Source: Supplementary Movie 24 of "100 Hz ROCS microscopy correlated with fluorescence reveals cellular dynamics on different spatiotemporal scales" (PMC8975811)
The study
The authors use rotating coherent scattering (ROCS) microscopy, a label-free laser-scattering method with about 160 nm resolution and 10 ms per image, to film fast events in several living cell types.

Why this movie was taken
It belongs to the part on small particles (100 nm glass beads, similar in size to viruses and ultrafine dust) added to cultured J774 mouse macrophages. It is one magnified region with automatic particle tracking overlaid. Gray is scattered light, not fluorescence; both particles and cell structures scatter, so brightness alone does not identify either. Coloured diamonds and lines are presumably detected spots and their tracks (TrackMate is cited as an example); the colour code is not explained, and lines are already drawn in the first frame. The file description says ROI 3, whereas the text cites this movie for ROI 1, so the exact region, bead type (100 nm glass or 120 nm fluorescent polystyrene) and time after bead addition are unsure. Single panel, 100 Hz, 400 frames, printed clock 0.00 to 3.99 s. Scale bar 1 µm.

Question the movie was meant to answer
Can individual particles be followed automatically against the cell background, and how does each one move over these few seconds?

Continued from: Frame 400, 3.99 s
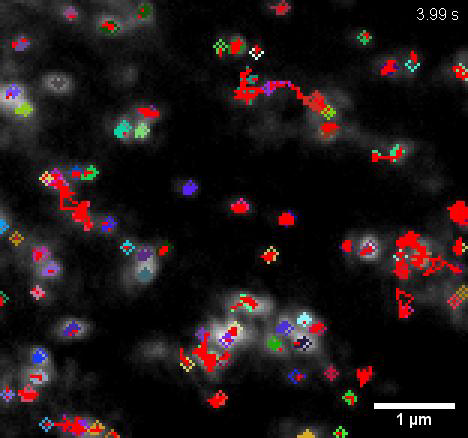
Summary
Macrophages present a receptor-rich, actin-supported membrane, on which a particle of about 100 nm may touch and leave, stay tethered or be taken up. In this movie most isolated scatterers hold their places from 0.00 to 3.99 s, wandering about 0.2 µm or less. A free bead would typically spread several micrometres, so any beads among them are probably bound to membrane, enclosed, or stuck to the coverslip. Confinement alone cannot separate these: in another recording of this experiment (Supplementary Movie 22), spots in apparently cell-free areas are as still as those over cells. Several sites lose and regain detection in place (0.36–0.44, 0.43–0.53 s).

A second population is not confined. Brief unmarked scatterers appear for one to a few frames, some shifting about 0.15–0.45 µm per 10 ms (0.10–0.12, 1.59–1.62, 3.45–3.46 s); others flash up and vanish (0.82–0.83, 2.58–2.62 s). The faster steps fit beads diffusing past; none of these stays.

The crowded patches keep changing. The upper patch loses light on its left by 0.99 s and reorganises until the end. Haze at the lower cluster's left margin retreats by 2.96 s and returns around 3.16 s, probably as membrane or cortex moves or defocuses. No uptake or sustained directed transport is visible.

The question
The movie answers partly. Automatic tracking follows many well-separated, stationary scatterers against the cell background (compare 0.00, 0.99, 2.23, 2.96 and 3.99 s). Even there, a marker can be relabelled while light remains (3.58, 3.79–3.83 s). It generally misses the fast scatterers, the ones that look freely mobile.

In patches, individual motion is unsure. Tracks jump onto neighbouring sites (0.32–0.38, 1.21 s), and some markers hold exactly still where almost no light is seen (0.80–0.83, 1.93–1.97, 2.17–2.27 s). The lower left traveller reaches the cell by a one-frame jump onto another detection's site (2.02 s), so relinking is its simplest explanation. The best candidate for slow real movement, about 0.2 µm in the upper patch by 1.34 s, stalls by 1.68 s. Scattering alone cannot separate beads from cell structures.

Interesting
1. Anchored scatterers flicker in and out of detection in place. They may tilt or move in depth with membrane, or interfere with nearby structures. The recurrence is well supported, its cause is not. Beads fixed to glass, beside beads on live and chemically fixed cells, would separate instrumental from cellular flicker.

2. Fast visitors last about 10–50 ms and leave (0.10, 0.82, 1.59, 2.58, 3.45 s). Confidence that they move or vanish is fairly high, because their light is visible without any marker; that they are beads is likely but untested. Bead-free controls and sparse, fast fluorescence imaging of labelled beads would test this, and scavenger-receptor blockade would show whether any contacts depend on those receptors.

3. Confinement differs between sites: many scatterers jitter within a spot's width, whereas some at patch edges swing about 0.25 µm (1.80, 2.96, 3.79 s). Softer tethers or flexing membrane folds could explain this. Confidence is low, given relinking. Tracking sparse fluorescent beads with a membrane label, before and after actin inhibition, would show whether beads move with membrane and whether the swings need actin.

